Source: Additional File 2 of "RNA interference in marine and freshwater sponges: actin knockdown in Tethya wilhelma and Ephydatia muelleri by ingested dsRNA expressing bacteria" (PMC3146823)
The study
The authors test ways of delivering double-stranded RNA (dsRNA) against cytoplasmic actin to a freshwater sponge and to the marine sponge Tethya wilhelma. T. wilhelma were pulse-fed for 4.5 h each day with E. coli expressing actin dsRNA; controls received non-induced bacteria.

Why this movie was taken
It is a viability check in the 8-day feeding experiment, using body contractility as the marker. It shows one dsRNA-fed juvenile, the one sampled for RNA 201 h after the first feeding, filmed over roughly the preceding day. A webcam took one image per minute through the bottom of a 24-well plate in artificial seawater. There is no fluorescent marker; the bright body is the whole sponge. Single view; the control is not identified in this movie. The printed clock (hh:mm) runs from 00:00 to 21:57. Scale bar 1 mm. The dish was removed for feeding and put back, so the specimen's position shifts at about 12:24; this is a handling effect.

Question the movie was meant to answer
Does the sponge's body change in size or shape over the recording, and if so, how and when?

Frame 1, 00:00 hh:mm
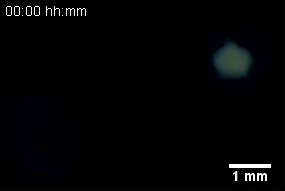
A juvenile *Tethya wilhelma* is a nearly spherical filter feeder with no muscles or neurons. Flat pinacocytes cover its surface and line its water canals, flagellated choanocytes pump water through and capture bacteria, and a mesohyl of migratory cells and collagen lies between, braced by bundles of siliceous spicules radiating from the centre. A lacuna-rich cortex surrounds a denser core (PMC2749020). In other work on this species, the whole body contracts rhythmically, in cycles of roughly 80 to 115 minutes (PMC1502136), as water is squeezed from the canals. Shortening pinacocytes are the favoured effectors, and in a freshwater sponge they contain contractile actin and myosin bundles (PMC9287330).

The experiment tests whether that machinery still works in an animal fed bacteria carrying actin dsRNA. Cells that take up the bacteria may release the dsRNA into the RNAi pathway and lower actin transcript. Existing actin protein could outlast its mRNA, so continued contraction would show viability without ruling out knockdown.

At the start the sponge is a compact, intact body roughly 0.9 mm across, its thicker core scattering more light than its margin. Its blunt corners probably mark where spicule bundles support the surface, and the faint point on one side could be an osculum, a bud or a body extension. One frame cannot tell whether it is contracted or expanded; that needs comparison with later frames.

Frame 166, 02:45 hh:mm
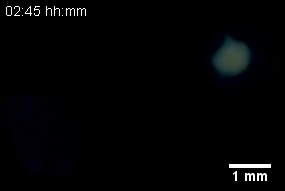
The sponge goes through two full contraction cycles, so its contractile tissue is working. Starting near 00:48 its projected area falls by about a quarter in 15 minutes, reaching its smallest size at 01:03, and it has almost fully re-expanded by 01:33. From about 01:54 it shrinks again by about a fifth, is smallest at 02:06, and has nearly recovered by 02:45. Each time both axes shorten together and the body contracts quickly and swells slowly, as expected if pinacocytes of the surface and canals shorten and squeeze water out before the canals refill. Water flow itself is not visible. The 63 minutes between minima are short beside the 80 to 115 minutes reported for this species (PMC1502136).

The surface is also remodelled. The blunt, five-cornered outline gradually gives way to a body rounded on one side and straight-flanked on the other. The faint point persists and becomes a distinct cone with a broader base, which makes it a real part of the body, though an osculum, a bud and a body extension all remain possible. Uneven pull on the spicule-braced surface could reshape it this way, but slow turning of the animal could also alter its outline. Repeated contraction supports viability, but says nothing about how far actin transcript has fallen.

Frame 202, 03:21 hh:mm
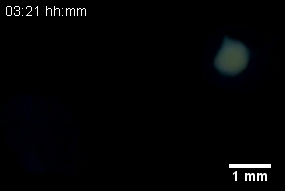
The sponge enters its third contraction after re-expanding from the one at 02:06. It is largest near 03:06 to 03:09, then its width falls by roughly a tenth, from about 0.94 to 0.85 mm, by 03:21. Both flanks draw inward while the long axis through the cone barely shortens, so tension is either uneven or resisted more along that axis, perhaps by spicule bundles. Pinacocytes lining the surface and canals are probably shortening and squeezing water out, although the flow itself is not visible.

The cone persists but leans to one side as the neighbouring flank pulls in, and the blunt corner opposite it has smoothed out. These changes favour active surface deformation, though slight turning could contribute.

The animal's projected area is only about a tenth below its peak, less than half the loss seen in the two earlier contractions, so the minimum has probably not been reached. The contractile machinery evidently still works in this dsRNA-fed animal.

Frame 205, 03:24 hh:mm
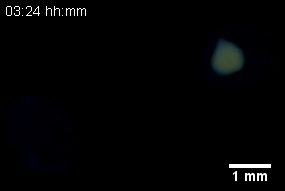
The contraction is deepening and now involves the whole body. Over three minutes the sponge's width falls from about 0.85 to 0.80 mm, and its long axis through the cone from roughly 0.97 to 0.89 mm, so its projected area shrinks by about a tenth. This revises my earlier reading: the long axis did not keep resisting, but appears to have shortened later than the width. Tension has probably spread through the pinacocytes of the surface and canals, expelling water and packing tissue and spicule bundles closer together. The core changes tint without becoming brighter, which fits a thinner, emptied cortex over dense core tissue.

The cone becomes shorter and merges into straighter shoulders, as if its base is drawn into the contracting body. The animal also shifts by about 0.1 mm, with both flanks moving the same way. It moved toward the same side in the contractions at 01:03 and 02:06, so an uneven pull toward an attachment is more likely than a dish movement; rolling remains possible. Coordinated shrinkage supports viability.

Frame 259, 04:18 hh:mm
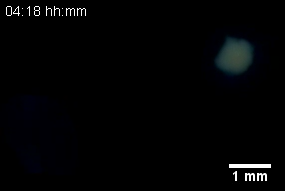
The sponge has passed its minimum and re-expanded, completing a full contraction cycle. It is smallest at 03:27, with projected area about a quarter below its peak, then widens steadily from about 0.80 to 0.93 mm by 04:18, close to its pre-contraction width. The long axis recovers from about 0.88 to 0.95 mm, mostly by 03:51. Shrinking took about 18 minutes and recovery about 50, matching the published expansion of about 45 minutes in this species (PMC1502136). Pinacocytes have probably relaxed while elastic mesohyl and choanocyte pumping refill the canals, though flow is unseen. The core regains its earlier tint, as expected if the cortex around it swells again.

Expansion is uneven: one flank barely moves while the opposite bulges outward, which moves the body back from its shift during contraction. This again suggests local attachment, or regional differences in relaxation. Blunt corners re-emerge as the body swells, and a shallow notch forms beside the cone, which persists with its identity unresolved. This reversible cycle is strong evidence of viability, but does not exclude actin knockdown.

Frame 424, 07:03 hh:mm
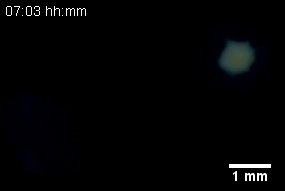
The sponge keeps cycling, with two more full contractions as deep as the last one. It stays large until about 04:48, loses about a fifth of its projected area by 05:06, and has regained its size by about 06:09. It then shrinks by another fifth between about 06:30 and 06:45, and by 07:03 has regained less than half of that loss. The minima at 03:27, 05:06 and 06:45 are about 99 minutes apart, slower than the first cycles and within the range reported for this species (PMC1502136). Pinacocytes probably shorten and relax repeatedly while the canals empty and refill.

A second point appears across a hollow from the cone by about 05:39 and sharpens as the body swells. It flattens during the contraction near 06:45 and stands out again by 07:03. Points and corners thus still tend to smooth away at maximal contraction and return with swelling, perhaps as soft tissue is drawn over the spicule bundles and then released, while an extension may also be growing. The cone now looks like one of several projections, making an osculum less likely. Rhythmic contractility persists, consistent with viability.

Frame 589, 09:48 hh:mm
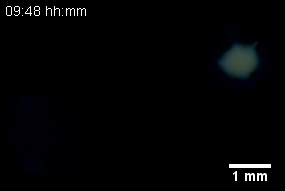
The sponge completes one more deep contraction and then, while re-expanding, lengthens one projection into a slender body extension. Having swollen until about 07:45, it loses about a fifth of its projected area within roughly ten minutes and is smallest at 08:06 to 08:09, about 85 minutes after the previous minimum. At 08:27 it is already refilling, and it regains its earlier size by about 09:20. Pinacocytes have probably shortened and relaxed as before, and no further contraction follows by 09:48.

The two points facing each other across the hollow smooth away at the minimum and reappear by 08:18. From 08:27 one draws out into a thin spike, reaching about 0.15 mm, while the other flattens into a blunt shoulder. The adjoining flank becomes a tapered point, which accounts for part of the added width. In other work, the slim body extensions of *T. wilhelma* are spicule bundles wrapped in a thin tissue layer, and such filaments can also grow into stalked buds (PMC2749020). Here, migrating mesohyl cells and pinacocytes may be building one along protruding spicules. The body and spike tip shift by about 0.1 mm after 08:27, the tip at least as far as the body, so nothing shows that the tip is anchored. This slender form makes an osculum unlikely for this projection.

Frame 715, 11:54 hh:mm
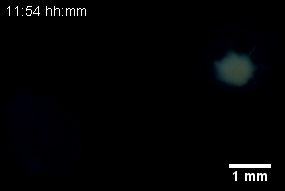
The sponge stays expanded for these two hours and extends its surface further, without a full contraction. Since the minimum near 08:09 almost four hours have passed, more than twice its usual interval, and no contraction of the earlier kind occurs in between. The projected area only dips by about 7% near 10:57 and otherwise drifts slowly down. The rhythm has therefore paused before any handling, so a pause needs no disturbance and is no sign of lost contractility. Why it pauses is unknown; the period coincides with active remodelling of the surface.

The slender extension grows from about 0.15 to 0.25 mm while thinning, as if its tissue is drawn out. Growth is not steady: it appears shortened near 11:00, together with the small dip in body size, and has drawn out again by 11:12. The tapered flank opposite forms a small spike by 10:30, then broadens, and further small points appear around the margin by 11:33. Mesohyl cells and pinacocytes are probably reshaping the surface around spicule bundles.

After 10:09 the body shifts almost 0.3 mm away from the extension's side, and the tip travels about as far overall, so it is not fixed to the dish over this time. Creeping, rolling and passive drift cannot be separated.

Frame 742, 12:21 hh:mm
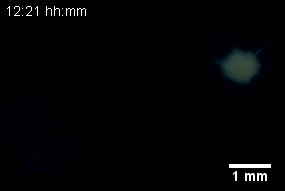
The sponge is now probably creeping: it sends out a leading extension while the body follows. The slender filament roughly doubles from about 0.25 to nearly 0.5 mm, its tip advancing at about 15 µm per minute along the same line. The body follows more slowly, about 0.15 mm, reversing its earlier drift away from that side. Meanwhile the point on the opposite flank narrows into a short spike whose tip hardly moves, as if it were stuck to the dish while the body pulled away.

One moving tip and one nearly fixed one argue against simple drift, which I could not exclude before; gradual motion also differs from a handling jump. Mesohyl cells and pinacocytes probably migrate outward to build the filament, perhaps along spicules. Whether it has attached and pulls the body is not visible.

The rest of the body stays near 0.9 mm across, so this is local remodelling rather than a whole-body contraction. It adds evidence of viability.

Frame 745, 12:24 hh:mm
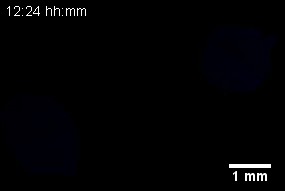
The sponge's behaviour cannot be read here. Its body and filament both vanish within three minutes, far too fast for contraction, creeping or tissue breakdown, and this fits the dish being taken away for feeding. The faint haze left behind is an image residue and not a swollen or dissolving animal, so nothing here counts against viability.

During a feeding pulse, choanocytes would be expected to draw in the bacteria and pass material to mesohyl cells, giving the dsRNA another chance to reach the RNAi pathway; none of that is visible. Handling may also disturb the sponge: in other work, mechanical and chemical stimuli can trigger contraction in *T. wilhelma*, and moving water could dislodge its fine extensions.

The creeping sequence is therefore interrupted, and whether the leading filament had attached remains unknown. Once the animal returns, its size and shape can be compared with 12:21, but its position cannot. If the clock does not count time off the camera, the contraction rhythm cannot be timed across this gap either.

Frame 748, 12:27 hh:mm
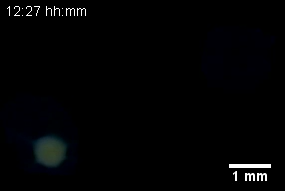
The sponge returns intact but small and rounded, probably in a contracted state. It measures about 0.78 mm across in both directions, against roughly 0.9 mm before the gap, and its projected area matches that at the earlier contraction minima. Pinacocytes have probably shortened and squeezed water from the canals, either in response to handling and water movement or as part of the endogenous rhythm, which had been silent since 08:09. The contraction itself happened unseen, and the darker image may hide some of the thin margin, so the true difference could be slightly smaller.

A very faint, straight filament still runs out from one corner for about half a millimetre, similar in length to the leading filament before removal. It may be that same extension, surviving handling in a new orientation, but the two views cannot be matched for certain. Other corners carry only short points, probably where spicule bundles brace the surface. The new position reflects handling, not creeping. Re-expansion in later frames would confirm contraction rather than lasting tissue loss.

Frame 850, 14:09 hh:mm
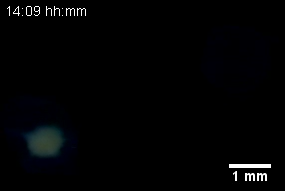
The sponge stays compact until about 13:10 and then recovers slowly and lopsidedly. It widens from about 0.78 to 0.85 mm, mostly after 13:00, while its other axis stays near 0.75 mm. Its projected area grows by about 15% by 14:09. After the 03:27 minimum it made up half its loss within 15 minutes, so this contracted state is unusually prolonged. Handling may have sustained it, or the darker image and a new orientation may make the body look smaller.

The faint filament is a clear thin line until about 12:40, then blurs and fades. At its base the corner draws out into a cone, which accounts for much of the widening. Pinacocytes and mesohyl cells may be moving along the filament, or the filament may be shortening into the cone.

The body moves nearly 0.3 mm, partly toward that side, fastest at first and little after 13:36. Settling could explain the early shift; creeping along an attached filament is possible, but no attachment can be seen. Continued reshaping supports viability.

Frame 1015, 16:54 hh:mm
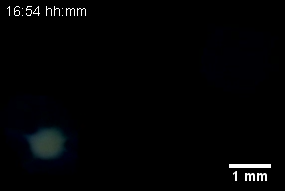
The sponge does not contract fully in this interval and slowly completes its re-expansion. Apart from a shallow loss of about 6% near 14:54 to 15:00, when it is slightly narrower and rounder, its projected area creeps up until about 16:33, when it again equals the area just before removal. The shape differs: the axis including the cone has lengthened while the other stays near 0.75 mm. The recovery supports my reading of 12:27 as a contracted state rather than tissue loss, although it took about four hours instead of one.

Earlier contractions took half an hour or more to recover, so one as deep as those would have shown here. The pause cannot be blamed on handling alone, because the animal had also gone without a contraction from 08:09 to 12:21. Handling, bacteria or actin depletion could still prolong it, but this movie has no control to test them.

The cone persists, lengthening a little near 16:33, while short points on the opposite flank change subtly, probably around spicule bundles. Body and cone shift back and forth together by 0.15 to 0.2 mm, twice, with little net travel, so directed creeping is not evident. The intact form is compatible with viability, but adds little evidence of contractility.

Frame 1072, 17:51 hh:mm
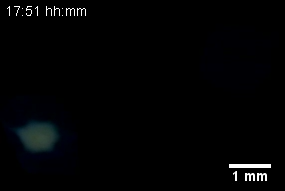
The sponge contracts fully again, the first contraction seen as it happens since 08:09 on this clock. From about 16:57 its projected area falls by about a fifth within roughly ten minutes and is smallest at 17:06; width goes from about 0.87 to 0.78 mm and the other axis from about 0.77 to 0.71 mm. The core changes tint without brightening, as in earlier contractions. Pinacocytes have probably shortened and emptied the canals, leaving the opposite flank's points standing out as soft tissue sinks between spicule bundles. The body stays small at 17:12, has made up more than half the loss by 17:21 and is fully expanded by about 17:35. This is somewhat faster than most earlier recoveries. The long pause therefore ended with a contraction as deep as those of the first hours, so the machinery had not weakened.

The body is drawn about 0.1 mm away from the cone during contraction, then advances about 0.3 mm toward it. The cone lengthens ahead, and the rear points smooth away. Creeping has probably resumed, with cells extending the cone, though attachment is not visible. Contractility and motility support viability, but not intact actin expression.

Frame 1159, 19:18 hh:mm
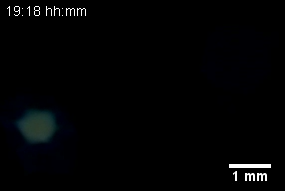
The sponge completes another full contraction cycle, 87 minutes after the minimum at 17:06. Between 18:21 and 18:33 its projected area falls by about a fifth, its width from about 0.95 to 0.84 mm and its other axis from about 0.78 to 0.69 mm. By 18:48 it has regained about half of this, and by 19:18 it is back to its earlier area, with a short axis of about 0.82 mm, the largest since handling. Pinacocytes have probably shortened and relaxed again, letting the canals refill. Depth and timing resemble those of the cycles before the long pause, so the rhythm has resumed.

The cone's slender tip fades during the contraction and stays short afterwards, so the width recovers only to about 0.9 mm. The extension was probably retracted or thinned, though the light also weakens after 18:40 and could hide a fine tip. After 18:33 the body moves about 0.2 mm, mostly across the cone's axis. The cone is therefore not simply leading it, and creeping in a new direction or slow rolling are both possible.

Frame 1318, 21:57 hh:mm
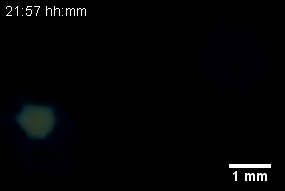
The sponge keeps a regular rhythm to the end, with two more full contractions. Its projected area falls by about a fifth to minima at 20:00 and 21:24, as deep as the earlier cycles, and recovers each time within about 30 to 40 minutes. The shortening is strongest across the cone: the axis through the cone loses less than a tenth while the other loses roughly a tenth or more. A point stands out opposite the cone both times, as if a spicule bundle there resists the tightening cortex. Pinacocytes probably shorten and relax repeatedly, though flow is unseen.

The minima at 17:06, 18:33, 20:00 and 21:24 are 84 to 87 minutes apart, steadier than the first hours and within the range reported for this species (PMC1502136). The sponge ends re-expanded, at least as large as just before handling and about its size at the start, which argues against lasting tissue loss at 12:27.

The cone persists and the body travels only about 0.1 mm, so creeping is minimal. Viability is well supported, but continued contraction cannot show whether actin transcript fell.

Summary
*Tethya wilhelma* pumps water through canals using choanocytes. In other work, it contracts its whole body without muscles or neurons, probably as pinacocytes lining the surface and canals shorten, and re-expands as the canals refill. This dsRNA-fed juvenile contracted fully ten times in view, each time losing about a fifth to a quarter of its projected area, usually within 10 to 20 minutes, and swelling back more slowly. Six contractions, smallest at 01:03, 02:06, 03:27, 05:06, 06:45 and 08:09, came 63 to 99 minutes apart. The rhythm then paused. Until 12:21 the animal stayed expanded while pinacocytes and mesohyl cells probably built extensions; one filament reached nearly 0.5 mm and the body moved after it. Handling interrupted the view at 12:24. At 12:27 the sponge was small and rounded, probably contracted, with a faint filament still extended, and it re-expanded over about four hours. Full contractions returned at 17:06, 18:33, 20:00 and 21:24, 84 to 87 minutes apart, and the animal ended about as large as it began. Water flow, cell shortening and actin levels were not visible.

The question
Yes: the sponge changes both size and shape, and the movie answers this clearly for reversible contraction and its timing. In a typical cycle, from 03:09 to 03:27, width falls from 0.94 to about 0.8 mm and the long axis also shortens; both largely recover by 04:18. The other nine cycles are similar in depth, and their spacing mostly fits the 80 to 115 minutes reported for this species (PMC1502136). Two stretches lack a full contraction, 08:09–12:21 and about 12:30–16:57. Shape changes most at 08:27–12:21, when extensions lengthen. Rotation or dim margins can mimic small changes, and the clock may leave out time off the camera at 12:24. The animal appears viable, but without a control or transcript measurement the movie cannot show whether dsRNA altered contraction or actin.

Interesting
1. The leading filament lengthened while the body followed and an opposite tip stayed nearly still (11:54–12:21). This could be attachment-based creeping; moderately sure. Sharper side-view imaging, substrate-bound beads and filament cutting would test whether it pulls.

2. The rhythm stopped after 08:09, about four hours before handling, while extensions grew and the body moved. It returned only near 17:00, and then at nearly constant intervals. Contraction may be suppressed while the animal remodels and creeps, with handling or bacteria prolonging the pause; low confidence from one animal. Long recordings of undisturbed, sham-handled and fed sponges, scored for both contraction and extension growth, could separate these causes.

3. Near 03:21 width shrank before the long axis, and the body shifted toward the same side in each of the six early contractions, then usually moved back. Contraction may spread across the tissue from or toward an attachment while spicule bundles resist it locally; low to moderate confidence, since rolling could contribute. In other work, contractions run as waves from the attached base upward (PMC1502136). Three-dimensional imaging at one frame per minute or faster, with surface markers and labelled spicules, could map local strain and any travelling wave.

